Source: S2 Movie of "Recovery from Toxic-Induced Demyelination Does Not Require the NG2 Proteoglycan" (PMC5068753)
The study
The authors ask what the NG2 proteoglycan does in mouse oligodendrocyte precursor cells (OPCs). They compare NG2-deficient (NG2-/-, eYFP knocked into the NG2 locus) and wild-type mice, testing viability, proliferation, migration and differentiation of isolated OPCs, and de- and remyelination in mice fed cuprizone.

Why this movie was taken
It is the NG2-/- example from the chemokinesis (undirected migration) assay; a companion movie shows NG2+/+ cells. OPCs were immunopanned from postnatal day 6–9 brains (about 95% pure) and plated in culture medium with either PDGF-AA (30 ng/ml) or FGF2 (20 ng/ml); which one was used here is not stated. Single greyscale transmitted-light view from a JuLI Br live cell analyzer; no fluorescent marker is shown. The caption gives 18 h in total. The methods say one image every 15 min, but the file has more distinct frames than that predicts, so the exact interval is uncertain. No scale bar or clock is visible.

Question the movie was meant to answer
How do OPCs lacking NG2 move when there is no imposed direction, in total path and average speed, and does this compare with wild-type cells?

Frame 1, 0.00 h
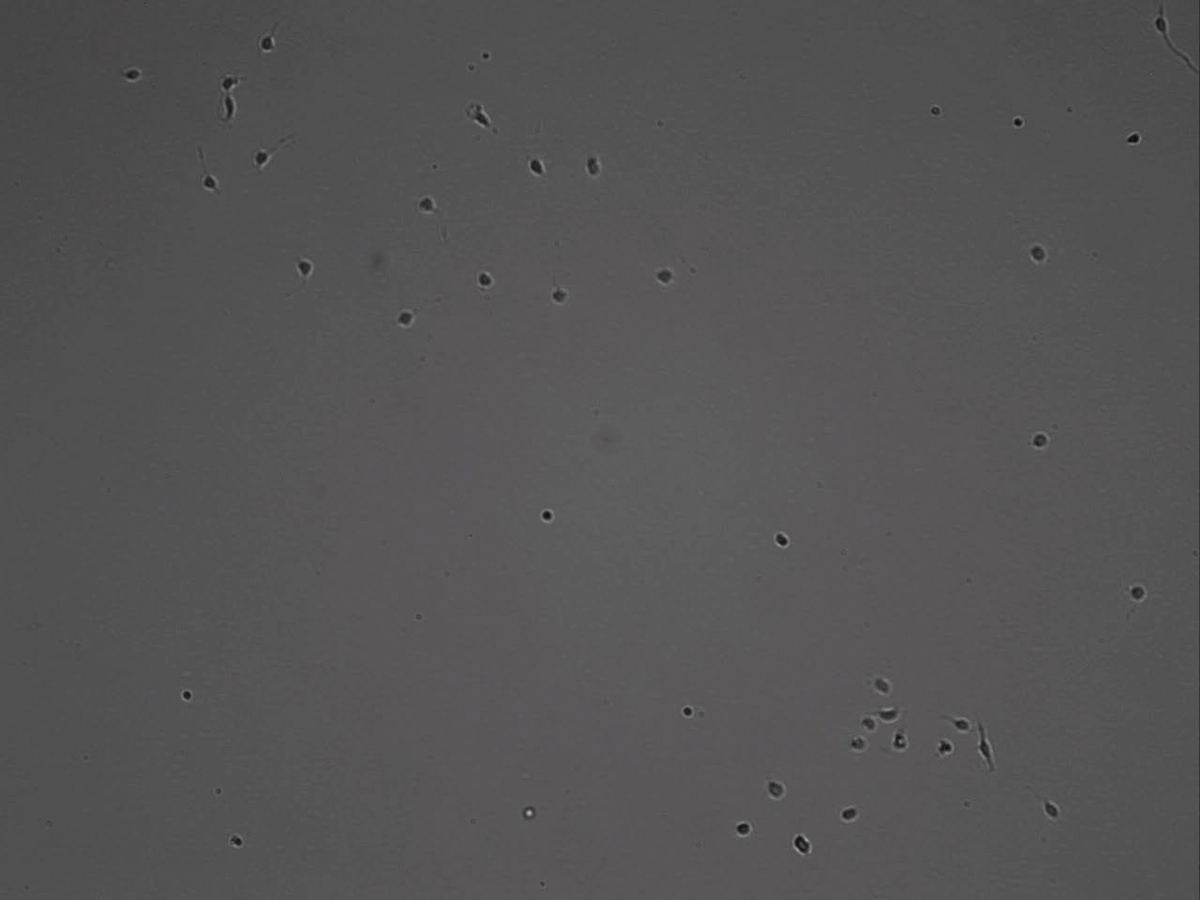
These are oligodendrocyte precursor cells (OPCs) from NG2-/- mouse brain, the progenitors that spread through the developing CNS before maturing into myelin-forming oligodendrocytes. A migrating OPC is typically uni- or bipolar: actin at the tip of a leading process explores and adheres, microtubules support the process, and actomyosin contraction helps bring the cell body forward. PDGF-AA or FGF2, whichever was used here, acts through receptor tyrosine kinases to support survival, division and motility. NG2 is a transmembrane proteoglycan that, in other work, binds matrix and growth factors and influences OPC polarity. With no imposed gradient, the assay asks how far and fast cells travel without it.

At the start the OPCs are sparse, in two loose groups separated by nearly bare substrate, so most have room to move without frequent contact. Many have attached and begun to polarise: small cell bodies carry one or two thin processes pointing in varied directions, as expected without a shared cue, and one cell at the edge of the field has a process many cell-body lengths long. Others remain rounded with no visible process, probably freshly settled or less adherent. The smallest, dense, smooth spheres may be dying cells, but one frame cannot establish that, nor reveal any speed.

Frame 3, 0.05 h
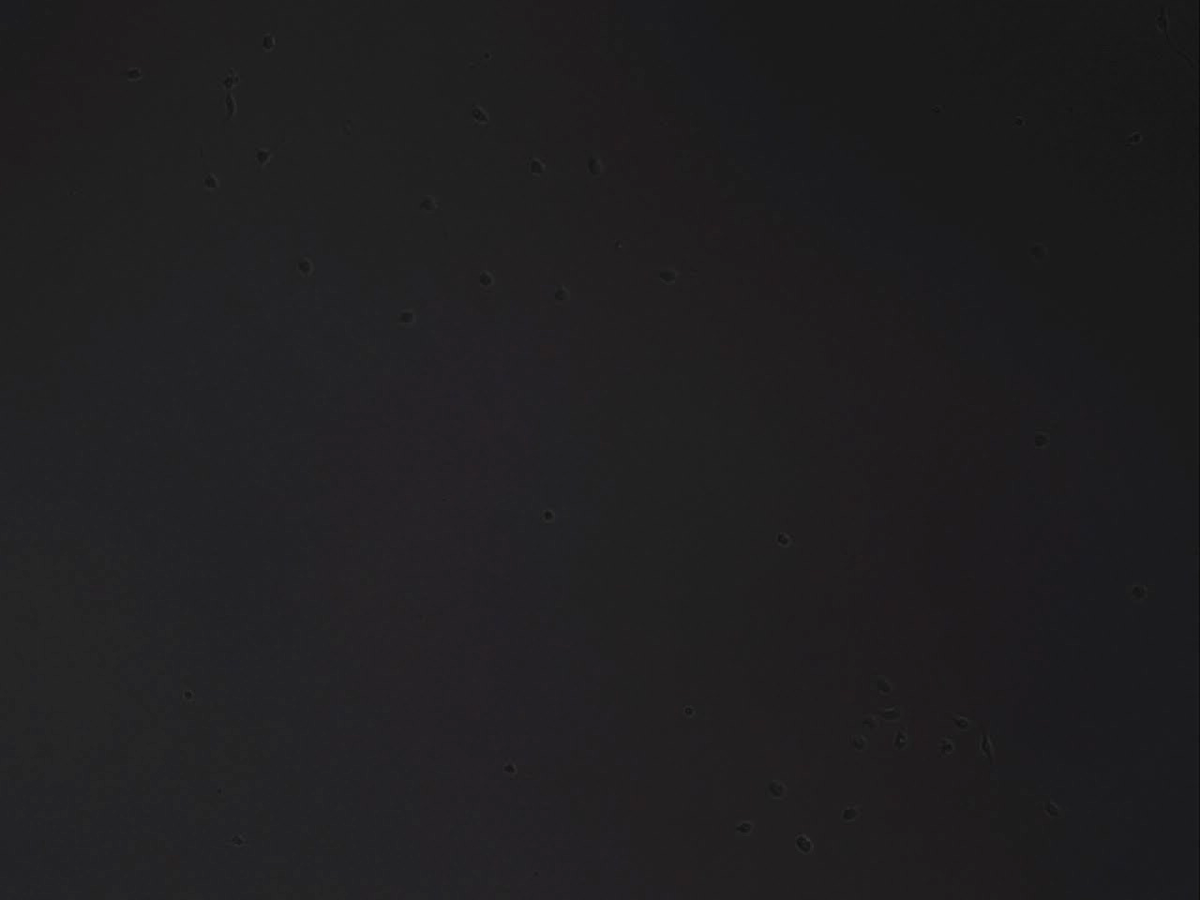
The OPCs have not measurably moved, as expected over a nominal three minutes. In other cultures OPCs average roughly 6 to 12 micrometres per hour without a directional cue (PMC5133942, PMC3850904), so a cell body would advance less than a micrometre, too little to see at this magnification. Nearly every cell, rounded or polarised, can be matched to its earlier position in both groups, so most are probably held by adhesions or at least resting stably on the substrate. The thin processes have become hard to see because the illumination dropped sharply, so this is not evidence that the cells retracted them.

A few small round bodies are the exception. One beside the tighter group, on its open side, has left its place, and a similar dark one now lies a few cell diameters away; one or two other specks appear within the spread-out group. That is too fast for crawling, so these are probably unattached cells or fragments still settling out of the medium, and they should not count as migration.

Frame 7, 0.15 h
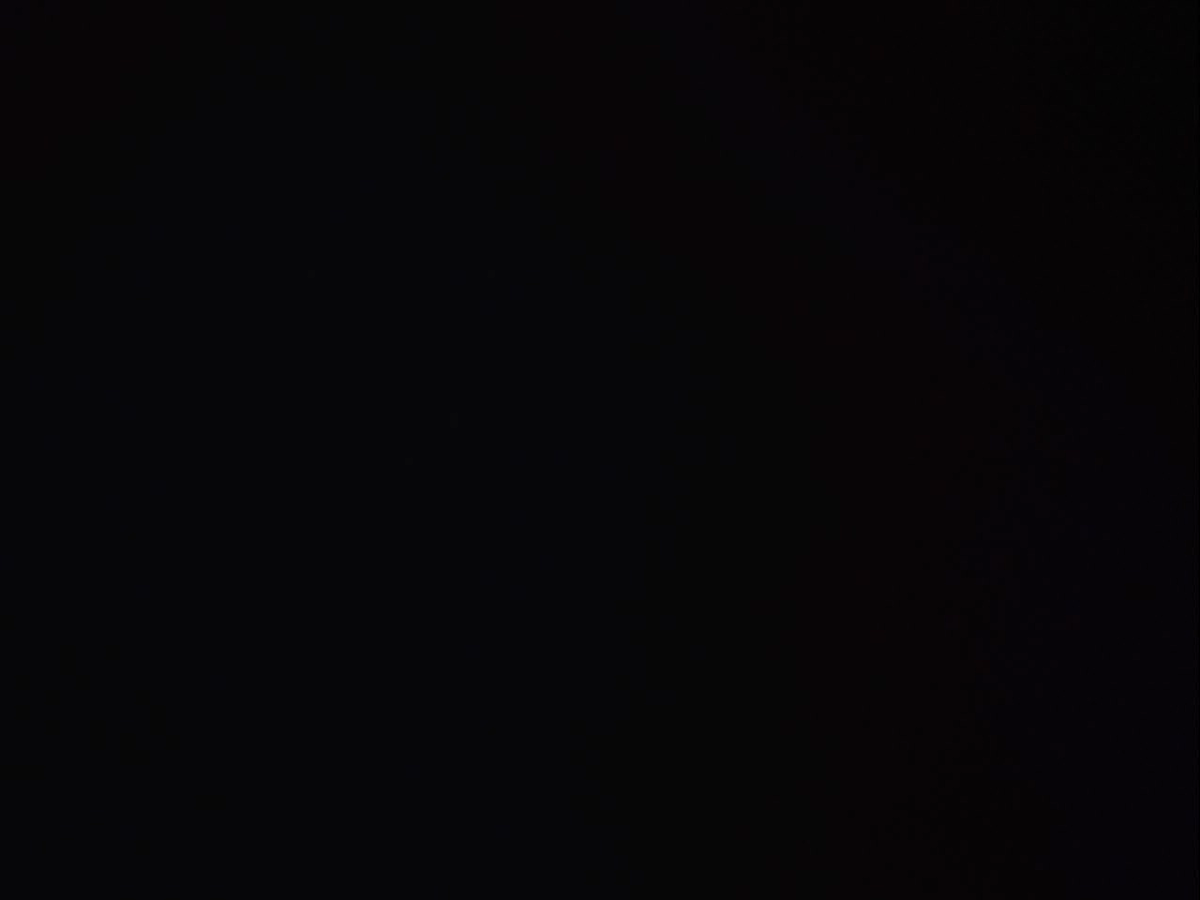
The OPCs cannot be followed one by one over this interval. The frame is almost black, and even when brightened it shows no cell body or process that can be matched with confidence. Averaged over all the places where cells sit, however, a faint darkening remains, as it would if the attached cells were still there, although video compression could also carry it over. The cells and the bare substrate between the groups fade together, so this is a loss of light, not detachment or death.

The cells were probably still where they were. At the speeds known for OPCs in other cultures, a cell body would advance only about a micrometre in a nominal six minutes. Process tips can extend and retract within minutes through actin turnover, but any such probing is hidden here. The frame therefore says nothing about how NG2-/- cells move. Paths should be resumed from the next readable frame, with this gap counted as missing data rather than as a pause.

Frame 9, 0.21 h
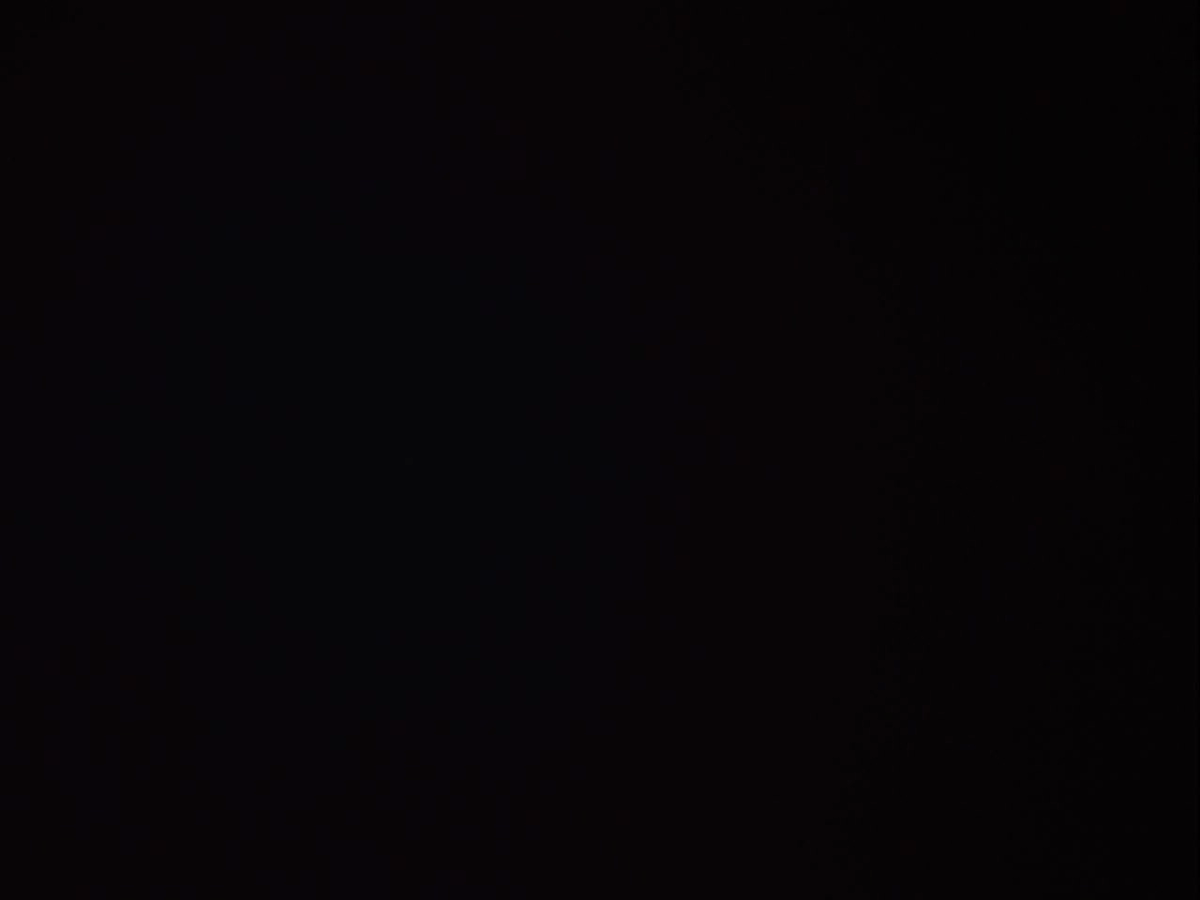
Individual OPCs still cannot be seen, so this interval says nothing about how NG2-/- cells move. The field stays almost black, and brightening it brings up only smooth bands and blocks from uneven light and compression. As before, only the average over all cell positions is slightly darker than its surround, which fits attached cells staying where they were. The shifting band edges should not be read as cells spreading or leaving.

The gap now spans several frames, but at most about ten nominal minutes. At speeds known for OPCs in other cultures, cell bodies would have advanced only a micrometre or two, so attached cells should probably be recognisable near their starting places once the light returns. Process tips, which can extend or retract within minutes, may not be. If the darkness is a fade added in editing, little or no culture time may have passed, so no speed should be calculated across it.

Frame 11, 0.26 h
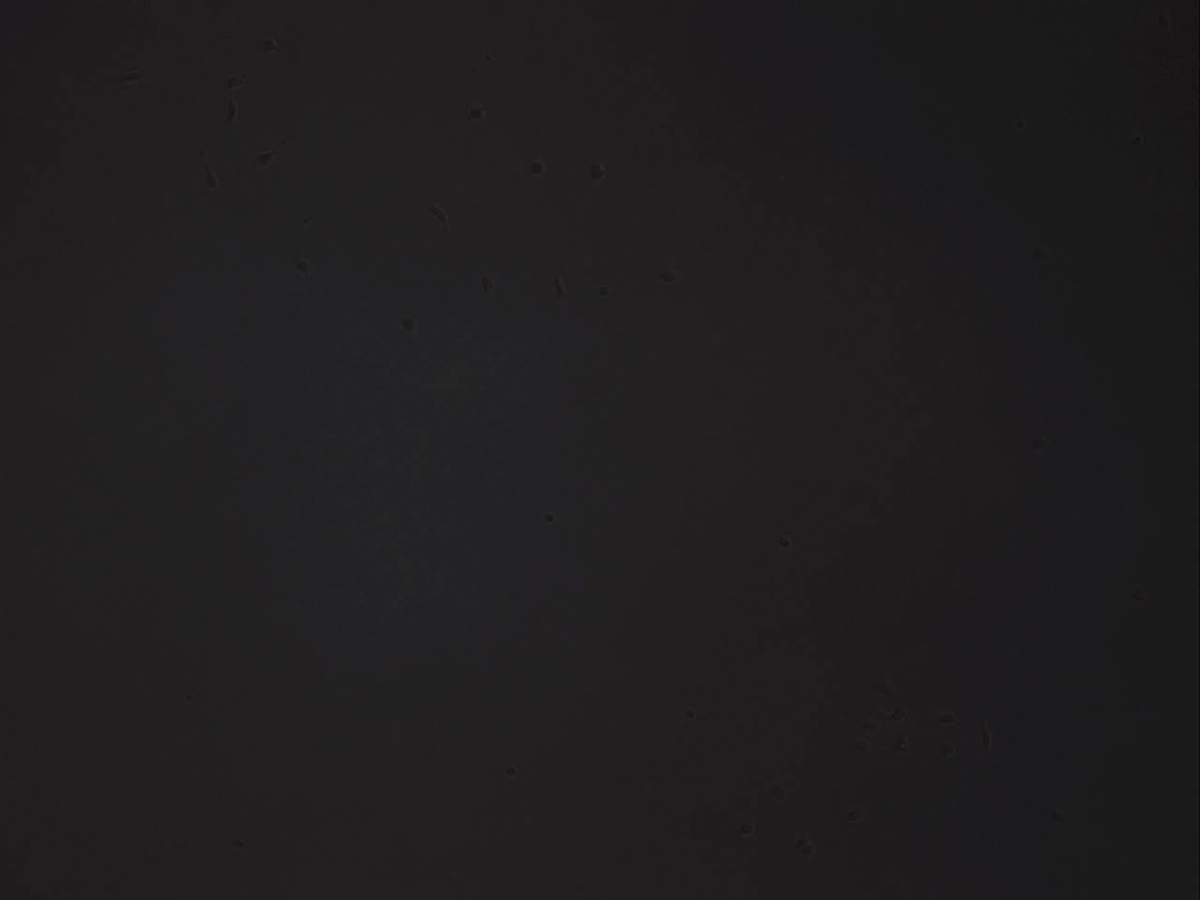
The NG2-/- OPCs went on living, and one probably divided, while the light was lost. The two loose groups are still on the substrate, and in the tighter group a large oval cell has been replaced by two smaller bodies lying end to end in its place. Real culture time therefore passed, so the blackout was not just an editing fade over a frozen field.

In the spread-out group several cells have changed shape and shifted slightly against the fixed spheres. One cell that had been round with a thin process is now a curved spindle lying along that process, about a body diameter from where it was: its body is probably being drawn into the process by contraction, with adhesions holding the front. Other cells keep tapered bodies, and their long axes point in different directions, as expected when each sets its own front and rear under a uniform growth factor. A small dark sphere has also come to rest in this group, probably a cell or fragment that settled.

The light is still too low to show fine processes, so those not seen may be hidden rather than retracted. The size of these steps cannot be turned into a speed while the elapsed time is uncertain.

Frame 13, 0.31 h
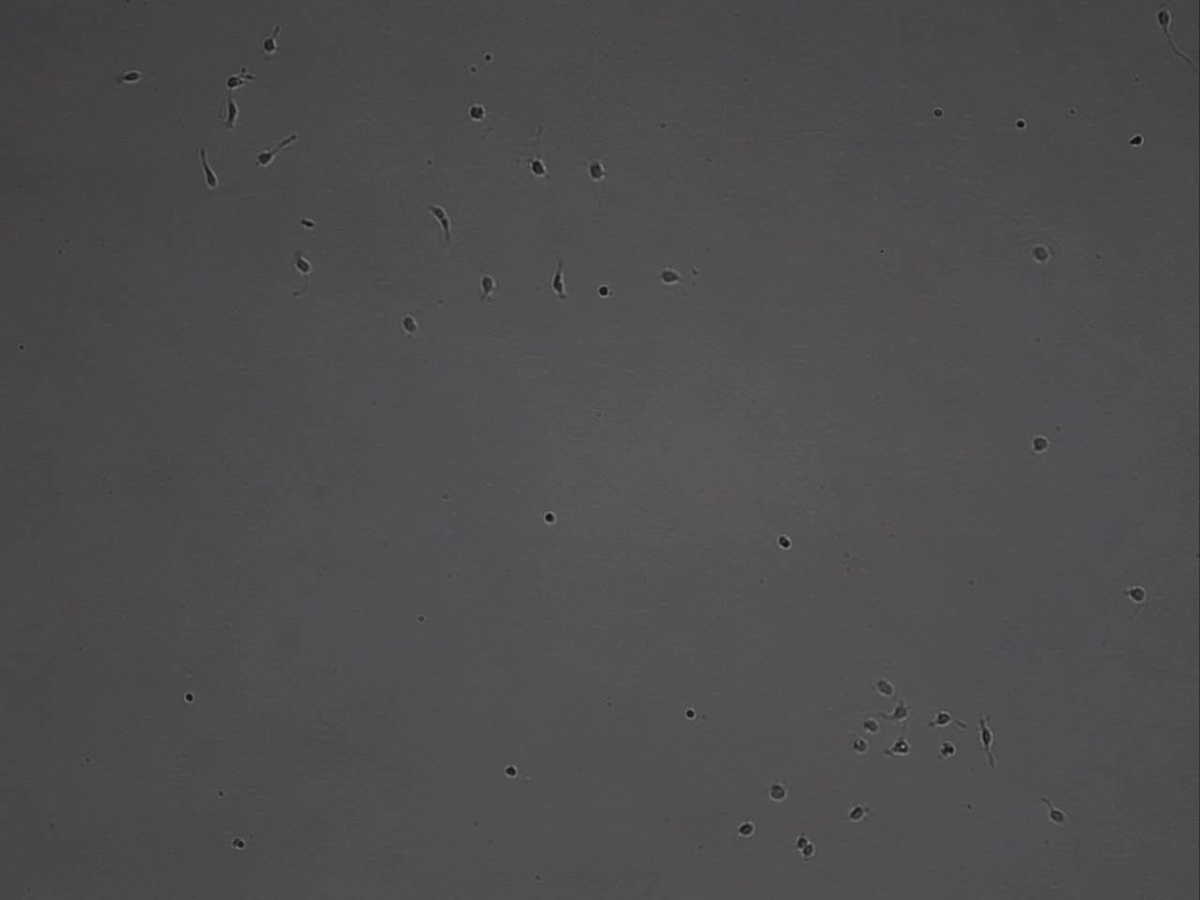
The NG2-/- OPCs are attached and polarised, and they have not measurably moved: every cell body that could be made out in the dim previous frame is still in place. Now that the light is back, the processes are visible too. Their sudden appearance across the whole field is restored contrast, not a burst of outgrowth.

Several cells in the more spread-out group are clearly unipolar, with a rounded body tapering into one process. One process ends in a thickened tip, probably a growth-cone-like site where actin assembly and new adhesions test the substrate. Neighbouring cells point different ways, so polarity is set cell by cell, and losing NG2 does not prevent it.

Thin processes are now clear on cells that looked rounded in dim light. In the tighter group the two small bodies lie flat against each other, each a little under half the size of the oval cell they replaced, so they are almost certainly new daughters still adhering. This is a usable starting point for tracking.

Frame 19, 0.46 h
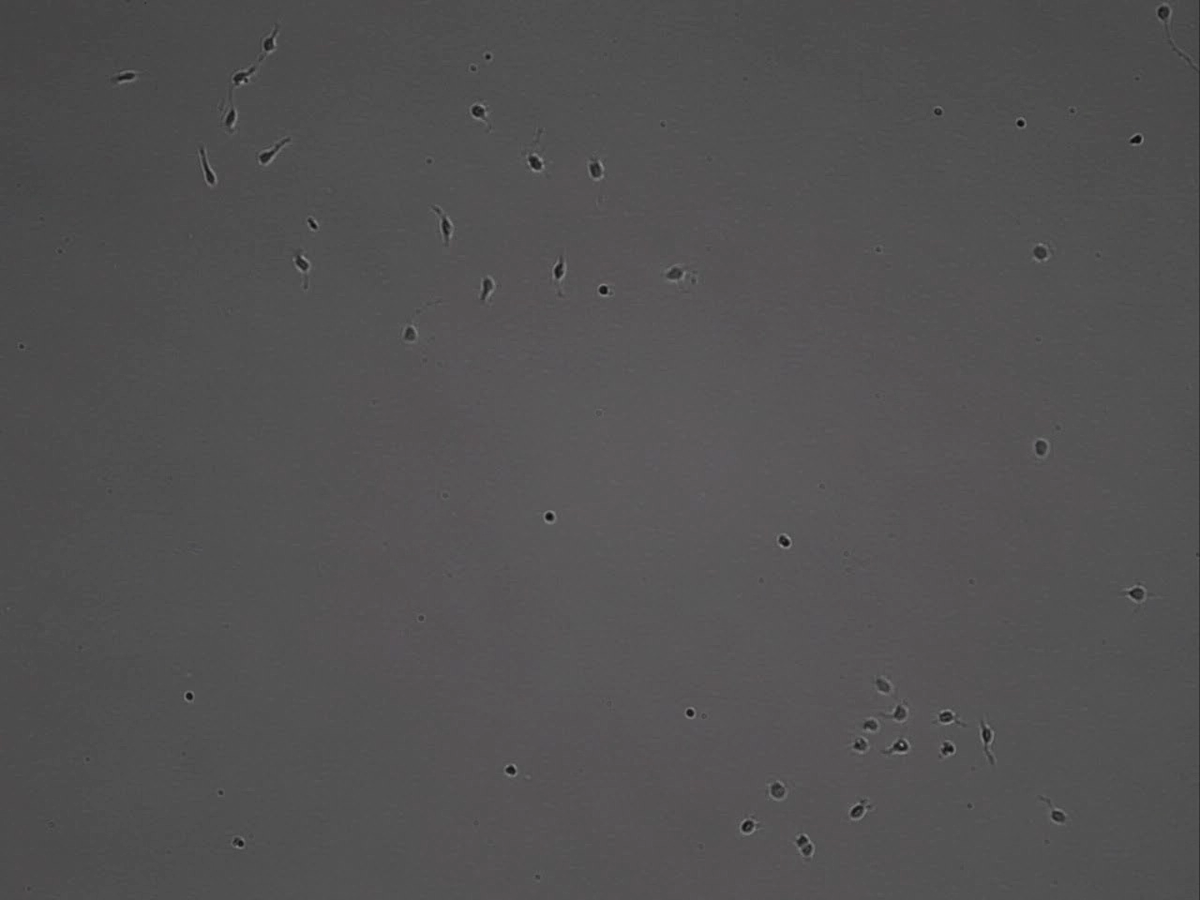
The NG2-/- OPCs have begun to migrate, and each goes its own way. In the spread-out group several bodies shift by about half a cell length while the dark spheres stay fixed, so this is not stage drift. One spindle-shaped cell slides along its axis toward one end, leaving a longer thin process behind. A nearby cell moves the opposite way. A third draws away from a fine process whose far end was already marked by a speck near the cell, so this is probably a trailing process still anchored at its tip, with contraction and new adhesions advancing the body.

At the edge of this group, the middle of three neighbours has shifted and elongated, and their processes now almost link them in a chain. This could be contact sensing or chance.

The tighter group barely moves. Two cells at its edge put out short, fine projections, each from one end of the body, probably actin-driven probing before any step is taken, and the new daughters remain together. Motility therefore begins without NG2, but its speed can be judged only against wild type.

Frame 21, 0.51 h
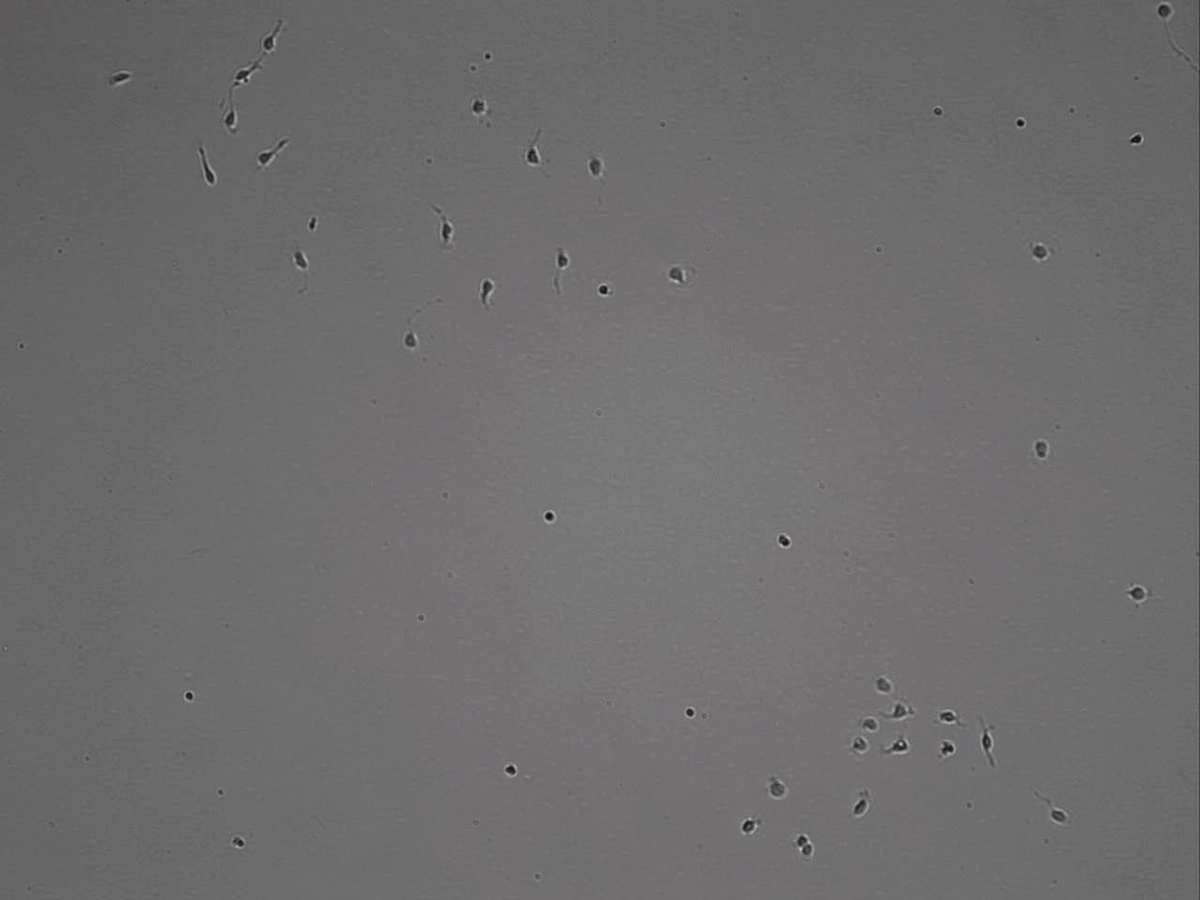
The NG2-/- OPCs keep migrating, and several hold the direction they had already taken, so front-rear polarity lasts for more than one step. In the spread-out group, the spindle-shaped cell slides further along its axis, trailing its thin process. The cell with the anchored process also moves further from the tip, which has stayed put, supporting the trailing-process reading. A nearby cell body advances toward its fine leading process, probably because adhesions near the front hold while myosin contraction pulls the body up.

Others reshape in place: the flattened cell near this group becomes more compact. At the edge of the tighter group, one cell's fine projections gather into a single thicker bud on the same side, another's body leans toward the side it was probing, and a unipolar cell lengthens its process. The chain of three stays linked, and the tighter group otherwise mostly changes shape.

Shifts of up to about half a cell body seem fast for a nominal three minutes, so the true interval is probably longer and speeds from the labels unreliable.

